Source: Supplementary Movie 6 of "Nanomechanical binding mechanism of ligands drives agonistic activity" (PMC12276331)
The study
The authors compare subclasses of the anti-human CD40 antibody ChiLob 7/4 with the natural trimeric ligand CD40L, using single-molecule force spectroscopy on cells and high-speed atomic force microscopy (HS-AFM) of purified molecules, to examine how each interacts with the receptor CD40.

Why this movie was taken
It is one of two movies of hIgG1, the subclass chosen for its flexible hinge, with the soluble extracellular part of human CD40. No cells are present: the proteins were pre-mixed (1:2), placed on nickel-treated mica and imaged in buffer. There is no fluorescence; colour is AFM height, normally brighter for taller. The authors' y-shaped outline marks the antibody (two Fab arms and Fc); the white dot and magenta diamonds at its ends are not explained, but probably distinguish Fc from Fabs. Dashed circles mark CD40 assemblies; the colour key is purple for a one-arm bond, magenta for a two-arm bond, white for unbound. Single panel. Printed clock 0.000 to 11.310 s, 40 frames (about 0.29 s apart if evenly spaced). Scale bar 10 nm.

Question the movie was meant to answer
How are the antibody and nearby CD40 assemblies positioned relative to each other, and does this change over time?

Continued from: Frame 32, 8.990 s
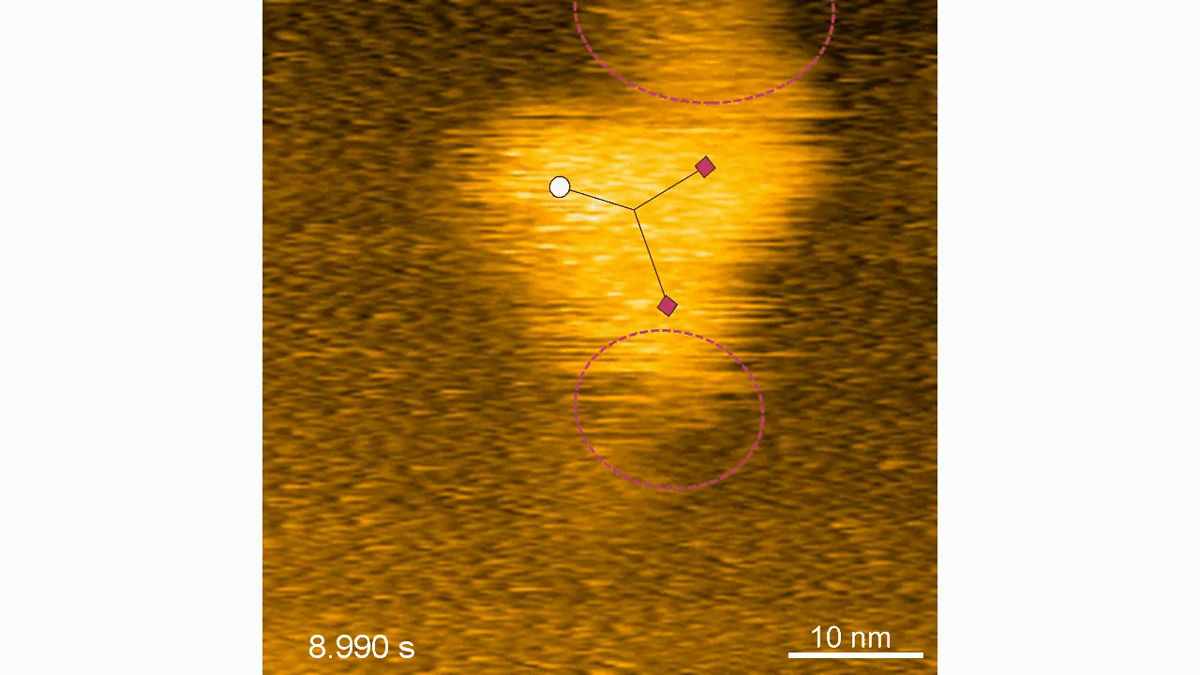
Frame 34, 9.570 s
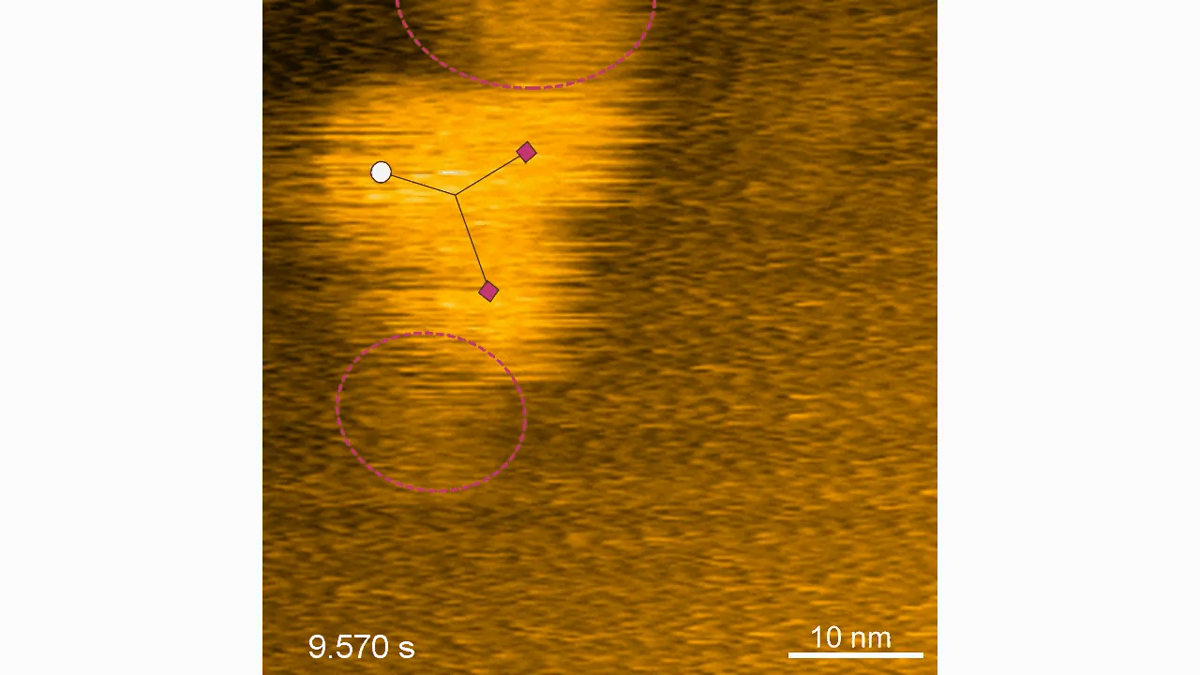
The lower CD40 keeps its place below the antibody while the upper contact holds. By 9.280 s the authors' lower outline moves over 3 nm back toward the presumed Fc side, and by 9.570 s nearly 2 nm more, which returns it to the faint CD40 material. That material stayed 18 to 19 nm from the antibody's centre throughout, so the moves are re-tracking rather than CD40 pivoting on a tether. Raised material still projects beyond the lower Fab and now lies partly outside the outline, so the closer contact at 8.990 s was probably the outline enclosing the Fab end.

This material reaches about 7 nm past the drawn Fab tip, near the top of its range in this movie, so the y probably falls short of the real Fab end; bound CD40 could add to it. The arms look more separate, but the drawn y neither turns nor opens.

The antibody and upper outline jump about 10 nm together in the last scan. A faint neighbour now comes into view about 28 nm away, on the same side and at nearly the same distance as the one seen at the start, so the field moved and not the complex. The upper bridge persists. The authors still key two-arm bonds, extending the second rebinding to about 2 s.

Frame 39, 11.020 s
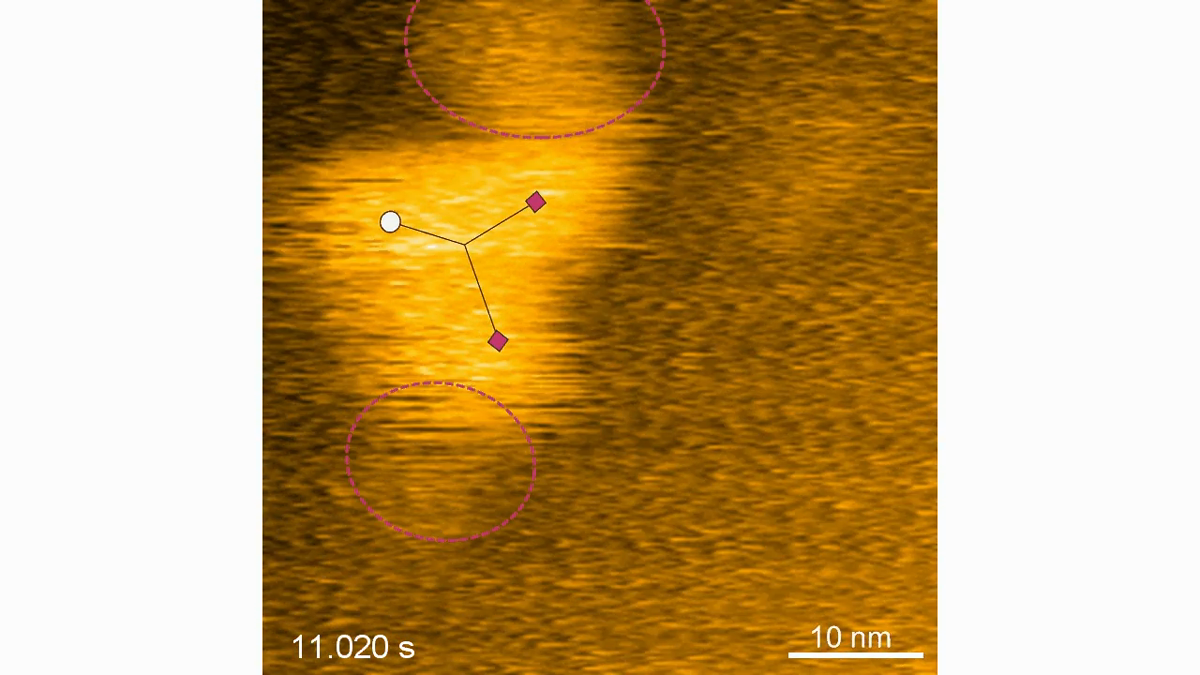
The antibody keeps both CD40 links, according to the authors' key, so the second rebinding at the lower Fab has now lasted about 3.5 s. The upper contact still looks stable: its raised bridge persists while the group jumps about 4.5 nm, then wanders by 1 to 2 nm. The faint neighbour stays 28 to 29 nm away through this, so it is drift.

At the lower Fab, the authors move the CD40 outline about 11 nm away from the Fc side by 10.150 s, around a bulge beside the Fab tip. It is flattened beneath the Fab at 10.440 s and back in its original place by 10.730 s. The faint material stays at the old site, 18 to 19 nm from the antibody's centre, in every one of these frames, so the assembly did not visibly move. The raised Fab end does move, leaning away from the Fc side at 10.150 s and back by about 3 nm at 10.440 s, so the bulge is probably this mobile end, though a CD40 it briefly contacts is possible.

The drawn y neither turns nor opens, so hinge flexing remains unmeasured.

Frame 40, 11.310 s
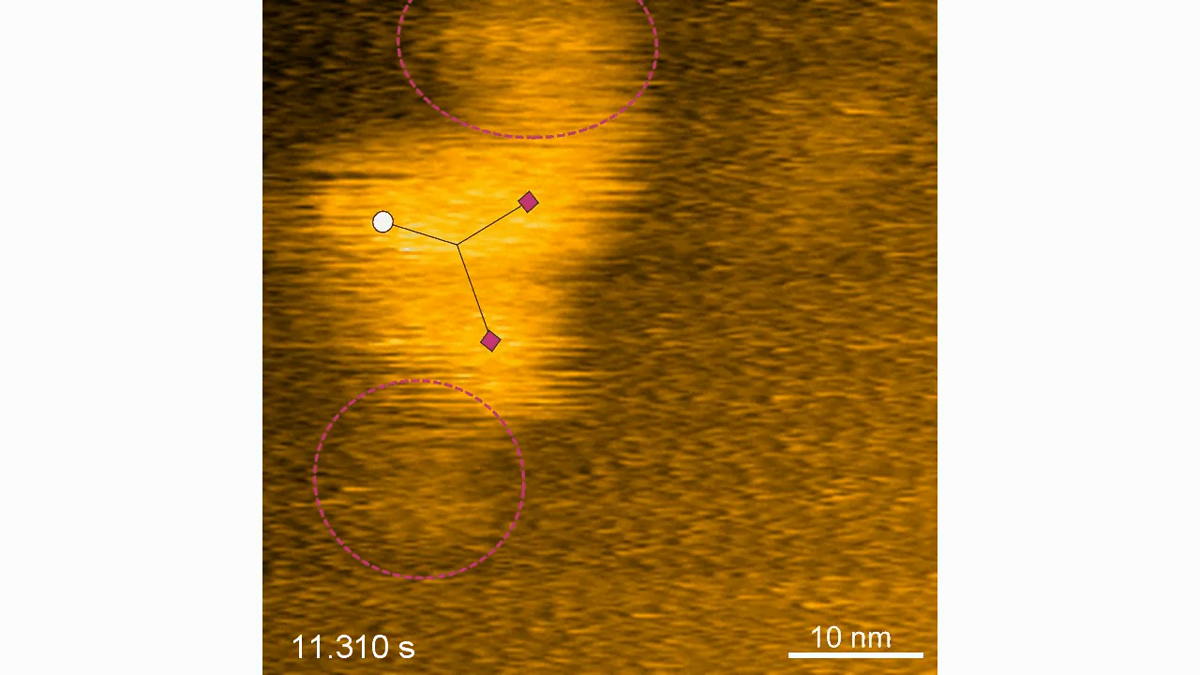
The antibody ends the movie still holding both CD40 assemblies by the authors' key, so the second rebinding at the lower Fab has lasted about 3.8 s. The antibody and upper assembly shift together by only 0.5 nm, and their raised bridge persists. The lower outline enlarges outward and its centre moves from about 16 to 17.5 nm from the antibody's centre, but its near edge stays put. It now encloses more of the faint material, which has not moved, with a shallow gap before the ragged Fab end, so this is redrawing rather than stretching or release.

Over 11.3 s, both CD40 assemblies hold their places beside the antibody. The upper one joins it by a raised bridge; the lower is faint but stays 18 to 19 nm from its centre wherever that site is in view. The authors score the lower contact as lost twice, but the first time the CD40 is still visible in place and the second time its site is off the field. What clearly varies is the lower Fab end, which swings by 3 to 4 nm. A Fab releasing and regripping a CD40 that mica holds nearby would fit, and so would one mobile Fab that never lets go. The fixed y leaves hinge flexing untested.

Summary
The hIgG1 antibody can grip CD40 with each of its two Fab arms, which a hinge joins to the Fc. On cells, bringing receptors together promotes CD40 signalling; here purified proteins show only binding geometry. From 0.000 s the authors score both Fabs as bound, one to each of two CD40 assemblies. The upper contact stays steady: a raised bridge persists throughout, consistent with a bond outlasting the movie, although adsorption to mica could also keep this pair together. The lower CD40 is faint, but it too stays in place, 18 to 19 nm from the antibody's centre, wherever its site is in view. The authors score it as lost in single frames at 5.510 s and 7.250 s, and regained at 5.800 s and 7.540 s; the second rebinding lasts to 11.310 s. The height data confirm neither loss: at 5.510 s the CD40 is still there, and at 7.250 s its site is mostly off the field. What does move is the lower Fab end, by 3 to 4 nm between scans. Shared jumps of several nanometres are drift, because faint neighbours move with the complex. The drawn Fab angle stays near 100° because the y is a fixed template, so hinge flexing remains untested.

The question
Mostly answered for position, not for binding. The antibody lies between two CD40 assemblies, one beyond each Fab, with the presumed Fc pointing away from both (0.000, 3.190 and 6.670 s). The upper assembly keeps its place to within 1 to 3 nm, its outlined centre about 16 to 17 nm from the antibody's centre; its largest departure, about 2 to 3 nm sideways at 6.380 s, could be scan shear. The lower assembly's outline wanders, mostly within 13 to 19 nm, and jumps at 8.990 s and from 10.150 to 10.730 s, but the faint material inside or beside it holds its place to within 1 to 2 nm. The arrangement therefore does not visibly change over time. Whether the lower Fab truly lets go at 5.510 or 7.250 s remains open.

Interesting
1. The lower Fab end moves while both CD40 assemblies stay put. It reaches into the lower CD40 at 5.220 s and lies about 3 nm to the side at 5.510 s, when the authors score a release, but it was in a similar place at 4.930 s, scored as bound. The scanning tip could cause some of this, since HS-AFM can disrupt even strong single-site binding in another system [PMC7496922]. Confidence is moderate for the motion and low for release. Varying scan speed and force on many complexes, with single Fabs and a non-binding antibody as controls, would test this.

2. The upper CD40 assembly is about 13 to 14 nm wide at half height and the lower about 9 nm, and the upper is taller. The upper may contain more CD40 copies; CD40 can self-associate without ligand, partly through its outer region [PMC5386471]. Confidence is low, because tip broadening and mobility affect size. Mass photometry and HS-AFM of CD40 alone could count copies.

3. Raised material reaches 5 to 7 nm past the drawn lower Fab tip in most frames, including 9.570 s. Fabs scored as unbound in the authors' hIgG2B recording (Supplementary Movie 7) reach about 4 to 5 nm past theirs, so most of it is probably the Fab itself, widened by the tip; bound CD40 could add the rest. Confidence is low to moderate. Imaging hIgG1 alone, then adding CD40, would distinguish these.

